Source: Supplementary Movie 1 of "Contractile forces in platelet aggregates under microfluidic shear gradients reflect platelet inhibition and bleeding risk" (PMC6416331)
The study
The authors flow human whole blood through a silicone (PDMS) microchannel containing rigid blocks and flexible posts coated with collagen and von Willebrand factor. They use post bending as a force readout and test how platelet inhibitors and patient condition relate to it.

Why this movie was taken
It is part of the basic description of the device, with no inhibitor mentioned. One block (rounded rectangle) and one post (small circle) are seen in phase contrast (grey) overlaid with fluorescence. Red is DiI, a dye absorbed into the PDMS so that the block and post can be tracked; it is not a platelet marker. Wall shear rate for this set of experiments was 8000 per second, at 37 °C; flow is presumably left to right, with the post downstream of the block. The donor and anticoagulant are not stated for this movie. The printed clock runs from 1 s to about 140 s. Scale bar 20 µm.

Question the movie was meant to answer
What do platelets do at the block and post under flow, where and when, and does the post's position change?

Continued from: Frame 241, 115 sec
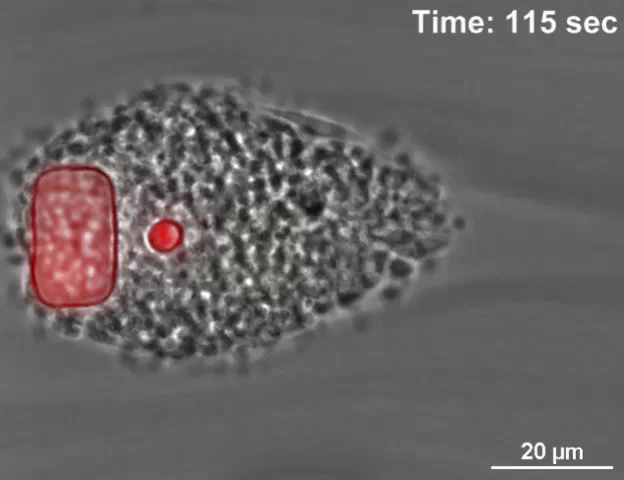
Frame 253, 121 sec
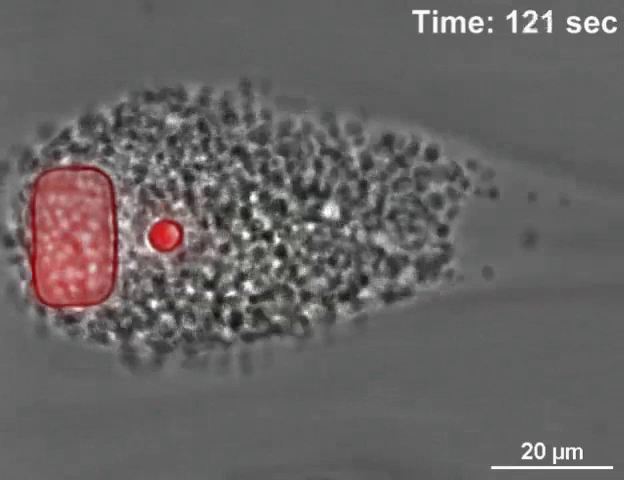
The plug repeats its slide, stretch and break cycle, but this time platelets leave it with a broader rear. At 117 s the flank where the slender body lay blurs and bulges rearward, and by 118 s the tail has advanced from about 46 to 63 µm behind the post. Such speed points to outer layers sliding on weak GPIb-VWF and immature αIIbβ3 links, with capture adding cells.

Drag then thins the tip to a beaded string reaching about 70 µm at 119 s, and by 120 s most of it is gone. The remaining rear is blunt, about 50 µm behind the post. One body at 60 µm barely moves between 120 and 121 s, so it is probably tethered. Platelets also fill a flank notch seen at 120 s.

Beneath this sliding, platelets about 35 to 46 µm behind the post keep creeping toward it, by roughly half a micrometre, so the tail's own contraction continues. The dark spot inside the plug disappears at 120 s, lost or covered, so rearrangement may reach deeper than the surface. The post holds its displaced position, and width stays near 45 µm.

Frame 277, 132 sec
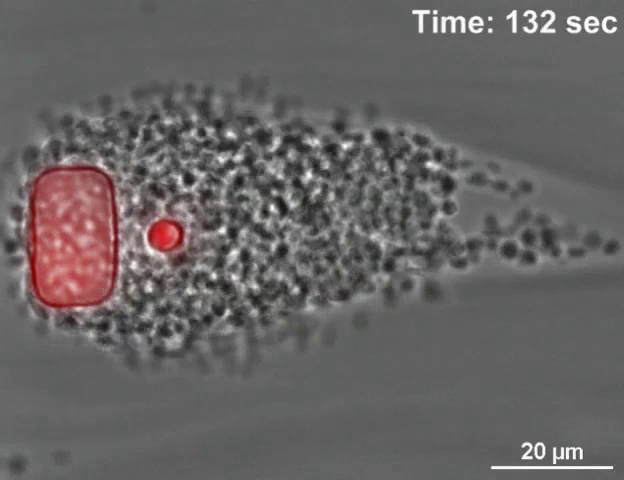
Platelets now do two opposite things in the tail: drag stretches the outer strings while the dense rear contracts. From 122 to 124 s they form a small point at one rear corner. By 126 s that flank blurs into slanting streaks as outer layers are drawn rearward, and by 128 s the streaks have become a beaded tail of rounded platelets. Its tip then creeps from about 68 to 74 µm behind the post by 132 s without breaking, which suggests that αIIbβ3 bonds or VWF tethers share the load better. A second string, from the opposite corner, holds near 60 µm.

Meanwhile, platelets of the dense rear, about 40 to 46 µm behind the post, are drawn roughly 2 µm toward it, against the flow, so the dense body stays near 48 µm. Some platelets within 20 µm of the post drift about 1 µm the other way, either pulled toward the tail or lying in layers that slide over the core.

The body at 60 µm stays put through 124 s, supporting a tether. The bright-edged cell in the filled notch is no longer distinct by 128 s. Loose, out-of-focus platelets now fringe both flanks.

The dark cleft is distinct again. The post stays about 0.8 µm nearer the block than at 1 s, so neither this longer tail nor its contraction detectably shifts it.

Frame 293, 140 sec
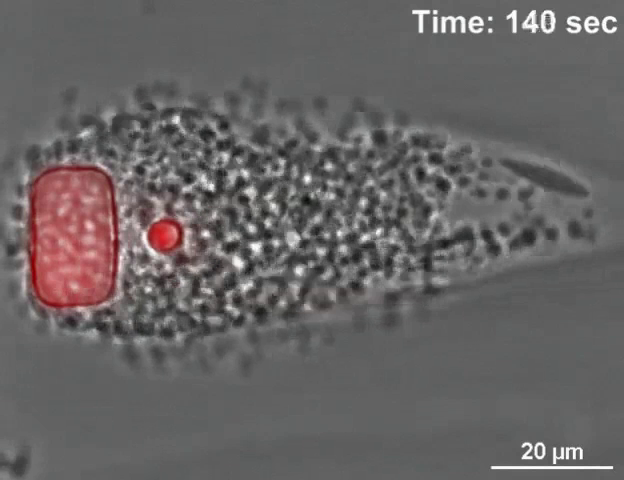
The plug's long tail loses its far end but keeps most of its length. It reaches beyond view at 133 to 134 s, then ends about 69 to 70 µm behind the post from 136 s. The surviving platelets thin from a cluster toward a single-file row, probably sharing drag through αIIbβ3 links and VWF tethers. A smooth, spindle-shaped cell about 15 µm long appears beside the opposite string at 140 s, probably a red cell caught at one end and stretched by flow.

Platelets also leave a smooth-edged bite in one flank at 137 s. By 140 s it has filled and slanting strands run into the tail, which fits another rearward slide. The opposite flank develops a shallow waist, so the shell still remodels. The dense rear, 40 to 46 µm behind the post, creeps another half micrometre or so toward it, so contraction of the young tail continues more slowly.

The post ends about 0.8 to 0.9 µm nearer the block than at 1 s. Nearly all of that shift came before 89 s, while the platelets around it were contracting, so the simplest reading is that they bent the post toward the block and then held it there.

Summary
Platelets flowing at high shear caught on the coated block and post, then on one another, and soon pulled the mass together. Other work suggests how: GPIb on stretched VWF, then αIIbβ3 links and actomyosin pull. None of these molecules was labelled here. Clumps began at the block's downstream corners (1 to 18 s), enclosed the post by about 36 s, and widened to about 52 µm by 76 to 89 s. From about 24 s, platelets in the wake moved against the flow toward the post: one 12 µm behind it at 28 s lay 6 µm behind it by 70 s, and one at 21 µm ended at 10 µm. This contraction was fastest before 53 s and nearly over by 89 s. Drag then competed with capture. The rear lobe broke at 91 to 93 s, outer layers slid rearward at 99 to 104 s, and the tail broke again at 105 to 110 s and 118 to 120 s. From about 108 s the young tail contracted in turn. By 140 s the dense plug was about 39 µm wide (about 45 µm with its loose fringe), with its tail reaching about 70 µm behind the post.

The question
Largely answered. Platelets gather at the corners first (1 to 18 s), around the post (by 36 s), along the flanks (to 76 s), then mostly in the wake. The post's position changes: it lies about 0.3 µm nearer the block by 36 s, 0.45 µm by 53 s, 0.65 µm by 70 s and 0.75 µm by 89 s, then stays nearly level, ending 0.8 to 0.9 µm nearer. The block shifts far less. The direction opposes forward drag, and the timing matches contraction of the surrounding platelets, so contraction is the best explanation. The plug could also have shielded the post from flow, letting it spring back, and burial in cells slightly alters its outline, but neither would draw platelets inward over several micrometres. No inhibitor or force calibration is shown.

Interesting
First, contraction seems to run on a clock set by when platelets arrive: the first mass shortens from about 24 to 85 s, and the tail laid down near 104 to 108 s shortens afterward while the older core does not. In another device, the P-selectin-positive core also contracted less than the rest, though at low shear and after flow stopped (PMC9192180). I am confident of both movements, less so of the clock. Label platelets in pulses, track each group with P-selectin, and use low-dose blebbistatin, since higher doses also impair adhesion under flow (PMC10877441).

Second, the shell yields repeatedly (91 to 93, 99 to 104, 117 to 120 s) while the post holds, and the plug narrows after 89 s with almost no inward motion of its interior. This suggests a soft shell redistributed rearward over a firmer core. I am fairly confident of the yielding, less so of the mechanical separation, because height is unseen. Confocal volume imaging with sparsely labelled platelets would separate sliding, loss and compaction; αIIbβ3 blockade would test the links.

Third, smooth cells, probably red cells, are caught and drawn out (64 to 70, 73 to 78, 140 s). They might bind through VWF or simply be trapped, and they could add drag to the tail. Identity is likely, adhesion uncertain. Label glycophorin A and VWF, and compare washed platelets with and without red cells at matched wall shear stress.

